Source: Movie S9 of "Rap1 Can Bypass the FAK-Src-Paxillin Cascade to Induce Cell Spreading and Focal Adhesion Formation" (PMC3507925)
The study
The authors replate human A549 carcinoma cells that stably express Epac1 (A549-Epac1) onto fibronectin-coated glass and film them with live-cell epifluorescence microscopy. They measure spread area, edge protrusion and retraction, and cell shape over time, and test what the small GTPase Rap1 (switched on through Epac1 by the compound 007) and Src family kinases do in adhesion and spreading.

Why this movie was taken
It is the condition with the Src family kinase inhibitor PP2 and without 007. The cell was trypsinised, kept rolling in suspension for 1 hour with 20 µM PP2, then plated on fibronectin. It expresses GFP-Lifeact, which labels filamentous actin (shown in greyscale, brighter where there is more signal). Single panel, cropped to one cell, 63× objective. Filming began about 30 min after plating, one frame every 5 min; the printed clock runs from 30 to 210 min. Scale bar 10 µm.

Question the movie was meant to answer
How do the contact area, outline and actin signal of a cell on fibronectin behave over 3 hours when Src family kinases are inhibited and Rap1 is not artificially activated?

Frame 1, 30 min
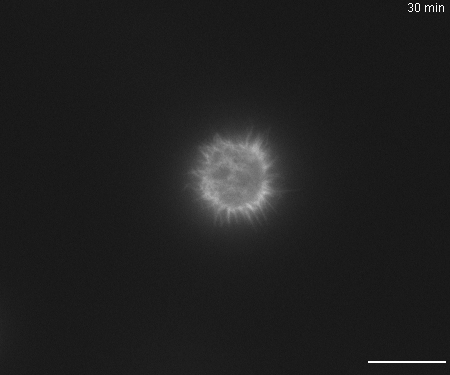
This A549 cell is meeting fibronectin again after an hour in suspension, and the movie tests how far it can build an adhesive footprint without Src signalling. Normally, integrins bind fibronectin, talin and other adaptors couple them to actin, and Arp2/3- and formin-driven polymerisation pushes the membrane outward while myosin II pulls back. Src family kinases, working with FAK, phosphorylate p130Cas and paxillin, which promotes Rac activation, protrusion and adhesion turnover. PP2 blocks that branch (though it also hits some other kinases), and without 007 the Epac1–Rap1 route, which can activate integrins and favour spreading, gets no artificial push.

At 30 min the cell has attached but barely spread: its round actin-rich body is only about 9–10 µm across, roughly what I would expect of a rounded cell, and it has no polarity. Lifeact marks F-actin concentrated in a peripheral ring, from which many fine spikes radiate about 2–3 µm, with one thinner fibre reaching further. These look like filopodia or retraction fibres; a single frame cannot separate them. No broad lamellipodium or stress fibres are evident. The cell therefore probably probes the substrate with actin bundles, but whether PP2 causes the small footprint needs the control cells.

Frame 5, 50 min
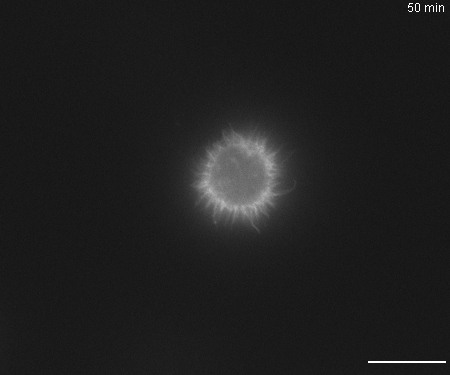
The cell stays poorly spread: over 20 minutes its round body remains about 9–10 µm across and no lamellipodium takes hold, yet the actin at its edge keeps turning over. The radial spikes are rearranged from frame to frame. A thread about 6–7 µm long appears by 35 min and is gone by 50 min, while curved threads now project elsewhere. Because these arise without the body shrinking, they are more likely filopodia, probably built by formins or Ena/VASP, than retraction fibres.

The long thread's tip held its place for about 10 minutes, and a faint spot remains there after the thread vanished, suggesting a substrate attachment that broke or was left behind. Actin polymerisation and some attachment therefore continue under PP2, but contacts are not converted into a wider footprint, perhaps because Rac-driven protrusion is weak.

The patchy F-actin over the cell's middle has smoothed out, leaving a clearer peripheral ring; this may be cortical reorganisation or a small focus shift.

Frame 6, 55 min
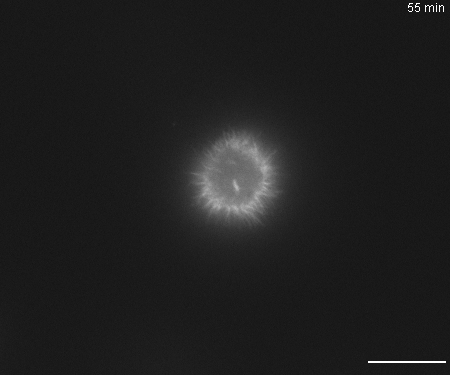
The cell keeps remodelling its actin without gaining ground: the body is still about 10 µm across, and its slight displacement is shared by the faint spot left on the substrate, so it is probably stage drift rather than migration. Both curved threads from 50 min are gone, replaced by a fringe of short, fairly straight spikes. That turnover within 5 minutes fits short-lived filopodia that rarely become lasting anchors.

The new event is a compact F-actin rod about 1.5 µm long beneath or above the cell's middle, well inside the peripheral ring. It could be a short bundle assembled at a ventral contact, or a microvillus or small ruffle on the upper surface; widefield imaging cannot place it in height. If it is ventral and adhesive, it should persist in place in later frames.

The ring is also less sharply bounded inside, with faint fibres crossing its inner margin, perhaps from cortical rearrangement or a focus change. There is still no lamellipodium, consistent with protrusion remaining the weak step under PP2.

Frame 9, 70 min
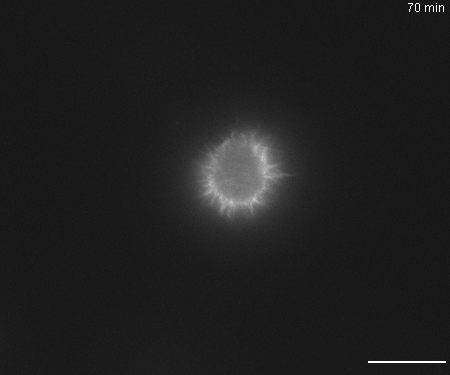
The cell is still probing without spreading, and its footprint may be starting to shrink: the actin-rich body, dense fringe included, narrows slightly from about 10.3 µm across at 50 min to 9.8 µm, and no lamellipodium forms. The central F-actin rod is gone by 60 min and does not return, so it lasted less than 10 minutes. That fails the persistence test for a stable ventral adhesion and fits a brief dorsal ruffle or microvillus better, although a short-lived contact remains possible.

At the margin, the dense fringe of fine filopodia-like spikes gives way by 70 min to fewer, coarser tufts on a sharper ring, except along the upper margin, where rim F-actin is now dimmer and hazier than elsewhere. Neighbouring bundles may be merging at their bases, perhaps through crosslinkers such as fascin or α-actinin, though a focus shift could contribute. One tapering spike, absent at 65 min, now reaches about 4 µm from the ring. With no matching retraction of the edge, it is probably a new filopodium. Actin bundle assembly thus continues under PP2, but this probing does not widen the footprint.

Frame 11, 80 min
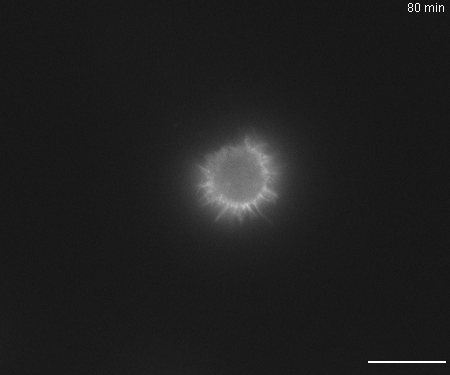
The cell keeps cycling its actin protrusions without gaining ground: its actin-rich body has eased in to about 9.6 µm across and no lamellipodium forms. The 4 µm spike that left the right flank at 70 min is gone by 75 min, with no spreading where it had been. By 80 min, well-separated spikes 2–4 µm long project from the lower margin, probably new filopodia. One short spike on the left flank may hold its place from 75 to 80 min, so a few may anchor briefly.

The F-actin fringe facing the faint substrate spot is now thinner, and the edge there has drawn in and straightened, so the outline is no longer round. Local cortical contraction or bundle disassembly could explain this, but it is not yet polarity.

A compact F-actin punctum appears over the cell's middle at 75 min and is gone by 80 min. Like the earlier rod, it is too brief for a stable adhesion. A dorsal microvillus or endocytic actin patch is plausible.

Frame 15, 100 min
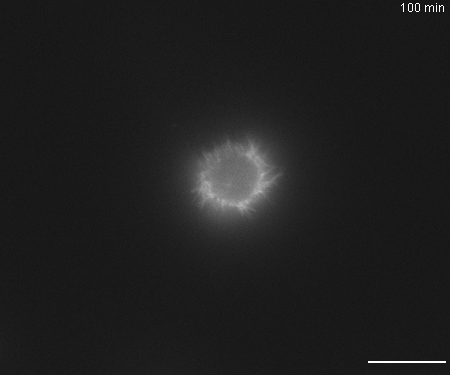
The cell still fails to spread and is slowly losing ground: its actin-rich body is about 9.2 µm across, down from 9.6 µm at 80 min, with no lamellipodium, while actin assembly keeps shifting around the margin. The long lower spikes seen at 80 min are gone by 85 min. New ones appear there by 95 min and are mostly gone again at 100 min, so repeated probing of the same sector has not advanced the edge. The thinned margin facing the substrate spot regrows some short spikes, but the upper rim beneath them is now scarcely brighter than the cell's middle, so its actin recovers only in part.

On the lower left flank, F-actin gathers into a dense patch by 95 min and partly disperses by 100 min, possibly a small ruffle or a cluster of bundles. A tapering spike group now projects about 2–3 µm from the right flank.

Central puncta return: one at 90 min, two at 95 min, faint traces at 100 min. One of them stays within about 1 µm of the same place throughout, so it may be a single structure lasting about 10 minutes; a ventral contact, a microvillus or a recurring endocytic site would all fit. Under PP2, actin turnover clearly continues; what is missing is sustained, anchored protrusion.

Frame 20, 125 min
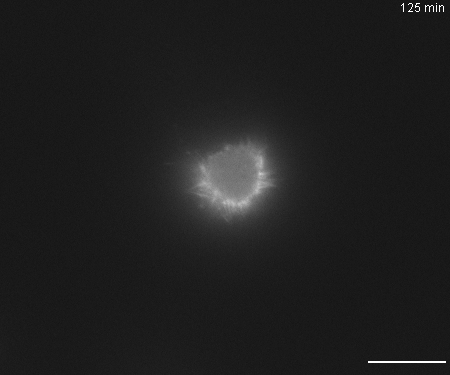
The cell makes a protrusion that lasts longer than most, though it still does not spread. An F-actin tuft pushes about 3 µm out toward the substrate spot by 110 min; its longest spike draws in by about 1 µm by 115 min, and the shorter tip then stays near the same place through 120 min while other spikes come and go. By 125 min the tuft has thinned, leaving a faint punctum near the former tip and a dim thread farther out. This suggests temporary anchoring followed by withdrawal, much as with the long thread of 35–45 min, so these remnants may be retraction fibres; new filopodia remain possible.

The margin beside the tuft becomes indented at 120 min, then nearly straight by 125 min, while bundles splay from both flanks. The upper rim as a whole has been no brighter than the cell's middle since about 105 min. The cell now looks angular, as expected if cortical tension, probably from myosin II, pulls between a few attachment sites. Adhesions are not labelled, so this is inference.

A brighter central punctum at 110 min lies where one was seen at 90–100 min, and fades through 115–120 min, so that site may be reused. Under PP2, some contacts apparently last about 10 minutes, but the actin-rich body stays about 9 µm across, with no lamellipodium.

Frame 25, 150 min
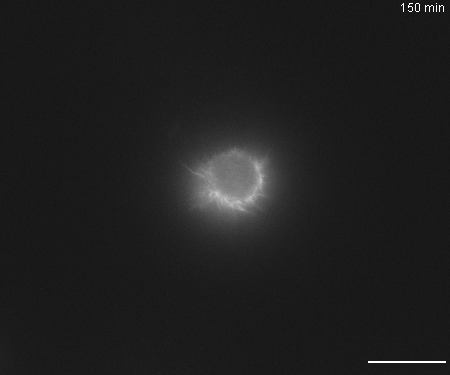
The cell goes on sending out F-actin bundles without spreading, most of them from its left and lower sides. At 130 min the left flank spreads a broad fan of bundles reaching about 3 µm, and by 135 min this has drawn back to a shorter fringe. Over the same 10 minutes the straight upper margin rounds up again, so any tension between attachment sites was released or rebalanced, but its rim stays poor in F-actin and carries only spikes shorter than 1 µm. The punctum and thread left near the former tuft are no longer clear by 130 min, which fits a failed anchor.

At 140 min F-actin bundles converge into a triangular tuft about 2–3 µm long on the lower margin. It is gone by 145 min, and the edge there has not advanced. A spike on the upper left flank at 145 min is followed by a thinner thread about 3 µm long at 150 min, possibly the same filopodium elongating. Below it, F-actin spreads into a hazy fan that could be a small ruffle or out-of-focus bundles.

The remnant on the substrate, fixed for about 100 minutes, shows a second spot at 140 min and looks like a short thread at 145 min. After two hours under PP2, actin assembly continues, but the body, now slightly under 9 µm across, shows no cumulative gain.

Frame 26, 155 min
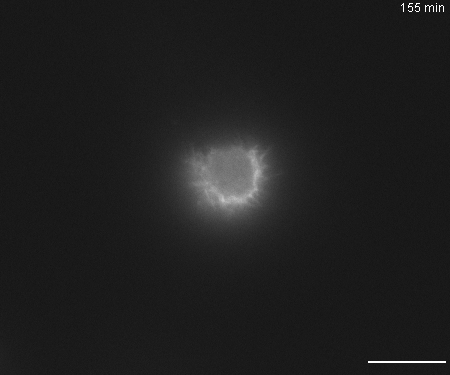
The cell takes on an angular shape again, much as it did at 125 min, without gaining footprint. Within 5 minutes the rounded upper margin flattens, while spiky bundles gather at both of its ends. The rim there was already no brighter than the cell's middle before it flattened, so the change is mainly one of shape. Cortical tension between two attachment regions could produce this, probably through myosin II, although a focus shift could also contribute. Its return suggests a reversible mechanical state; the weakness of the upper rim, by contrast, has lasted about 50 minutes and is a mild but lasting asymmetry.

The 3 µm thread on the upper left flank is gone, so it failed to become a lasting anchor. In its place, the hazy F-actin of that flank resolves into a splayed fringe of bundles reaching about 2–3 µm, with a notch at its upper end. It is about as far-reaching as the fan at 130 min, and it is ragged rather than a smooth lamellipodial sheet. Including spikes, the cell spans only about 9–11 µm; whether the fringe persists will show if it is adhesive.

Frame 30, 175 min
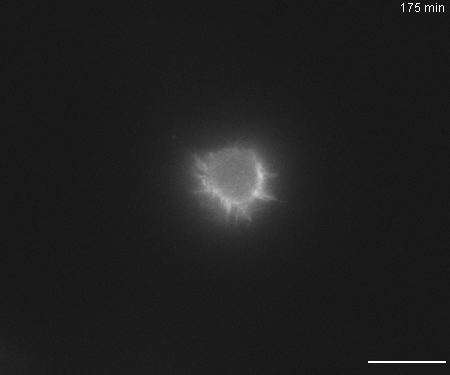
The cell partly sustains its left actin-rich fringe but still does not turn it into spreading. That sector keeps sending out bundles for 20 minutes, while the bundles themselves are replaced: two longer spikes at 165 min give way to a tapered upper corner at 170 min and a row of shorter, separate bundles at 175 min. Local actin assembly is therefore more durable than any single protrusion. Weak or rapidly exchanged adhesions could explain this, but adhesions are not labelled.

A dense F-actin mesh on the lower margin at 165 min, perhaps a small ruffle, has resolved into a narrow rim by 170 min. By 175 min, spikes 2–4 µm long project from the lower and lower-right margins. The upper margin raises spikes of about 1 µm at 170 min, then smooths again by 175 min, so the side poorest in F-actin can still polymerise it but does not rebuild a lasting fringe. Central puncta at 170 min are gone 5 minutes later.

Under PP2 the actin-rich body, dense fringe included, is now about 9 µm across, against about 10 µm during the first 20 minutes of filming, with no lamellipodium.

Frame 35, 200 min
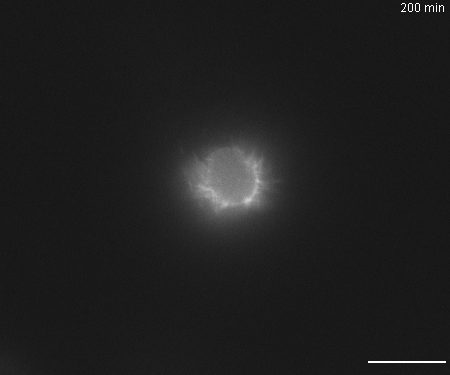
The cell keeps moving its actin assembly around the margin, and its left flank again builds a broad fan without enlarging the footprint. The lower-right spikes of 175 min are gone by 180 min, when bundles already project from the lower left. They gather into coarse tufts there by 185 min and project from the lower margin at 190 min, but that edge is nearly smooth again by 200 min.

The left flank has carried an actin-rich fringe for most of the time since the tuft of 110 min. By 195–200 min it forms a hazy fan about 3 µm wide, with a bright mesh at its base, similar in reach to those at 130 and 150–155 min. This could be a small ruffle, probably Arp2/3-driven, or raised, out-of-focus bundles, but it is not a clear lamellipodium. An elongated central punctum at 180 min is again brief.

The remnant beyond that flank is often a short thread whose bright part swings by 1–2 µm between frames, while a fainter trace is sometimes visible near the place it held until 135 min. It is probably a flexible strand tethered at that place. The actin-rich body is still about 9 µm across.

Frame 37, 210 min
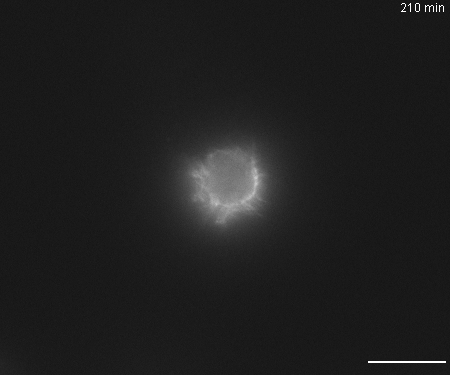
The cell ends three hours of filming still assembling actin bundles, on a footprint slightly smaller than the one it began with. The hazy left fan collapses by 205 min into two ragged tufts separated by a notch, and both clusters remain, reshaped, at 210 min. The sector stays active, but its failure to advance favours a transient ruffle or raised bundles over a lamellipodium. The upper rim remains no brighter than the cell's middle, as it has been since about 105 min.

At 205 min F-actin bundles also appear around the lower margin, and a dense tuft forms on the right flank. By 210 min that tuft has gone, leaving a narrow rim. The separate lower spikes have been replaced by one broad-based, blunt process about 2.5 µm long, perhaps neighbouring filopodia merging or membrane filling in between them. Whether it anchors cannot be known, as filming stops here.

The actin-rich body is about 9 µm across, against about 10 µm at the start, without a lamellipodium or evident stress fibres; its actin is lopsided, but it does not migrate. Assembly of bundles is clearly not the missing step under PP2; probably it is coupling them to stable, reinforced adhesions and to sustained Rac-driven protrusion. Attributing this to Src inhibition needs comparison with control cells.

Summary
A spreading cell must couple actin-driven protrusion to integrin adhesions on fibronectin. Src family kinases normally support this coupling through FAK, p130Cas, paxillin and Rac. Here the PP2-treated A549 cell assembles actin bundles for three hours without extending its footprint, which slowly shrinks. At 30 min it is round, with a Lifeact-rich peripheral ring, radial spikes and patchy F-actin over its middle, which fades by 50 min. Spikes and threads, probably mostly filopodia, then come and go, usually within 5–10 minutes. The longest-held are a thread at 35–45 min and a tuft at 110–120 min; both withdraw. From about 50 to 115 min the body narrows, and its upper rim loses F-actin and does not recover it. The outline turns angular at 125 min, rounds up by 135 min and is angular again at 155 min. The left flank repeatedly builds fans (130, 150–155 and 195–200 min) that never advance. At 210 min a blunt lower process has appeared, but the body has not widened. Protrusions form but seldom hold, probably because adhesions are not reinforced.

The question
The movie answers this for one cell. Over 30–210 min the cell stays poorly spread: its actin-rich body goes from about 10 to 9 µm across, roughly 15% less outline area, and spikes bring the span to about 9–12 µm. The outline alternates between round and angular, with only slight lengthening and no sustained migration. F-actin stays in a remodelling peripheral ring with spikes, tufts and brief fans; no clear lamellipodium or stress fibres appear. True contact area is not resolved, because widefield Lifeact does not separate attached from raised membrane. In the study's companion movies, an untreated cell roughly doubles its area and builds stress fibres, already spread cells round up within about 15 minutes of PP2 addition, and a PP2-treated cell given 007 spreads widely. That points to PP2 blocking spreading, and to Rap1 activation bypassing the block, although these are few cells and PP2 has other targets. In other work, 20 µM PP2 lowers FAK phosphorylation in A549 cells on fibronectin (PMC2720209), and inhibiting Src family kinases delays vinculin recruitment to new adhesions (PMC10435235).

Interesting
1. The upper rim fades to the brightness of the cell's middle by about 105 min and stays so, while the left flank is the side that builds fans; brief straightening of the upper edge (125, 155 min) is added to this. This may be weak symmetry breaking or uneven attachment. The asymmetry is clear, its cause uncertain; a tilted or drifting focus could add to it. Label myosin II and paxillin, then inhibit ROCK or cut the margin with a laser.

2. The body narrows mainly between 50 and 115 min, while actin turnover continues. Cortical contraction may slowly win over weak adhesion. A punctum recurs near one place from 90 to 120 min; it could be a contact, a microvillus or an endocytic site. Confidence is moderate for the narrowing, because a focus change could contribute, and low for the punctum. Use TIRF or interference reflection with z-stacks, plus clathrin and vinculin markers.

3. Spikes form for three hours without the edge following them, suggesting that bundle assembly is separable from spreading. I am fairly sure of the behaviour, not the mechanism. Image talin and a Rac sensor, activate Rac locally with light, and compare PP3 and Src-family-deficient cells, with and without 007.

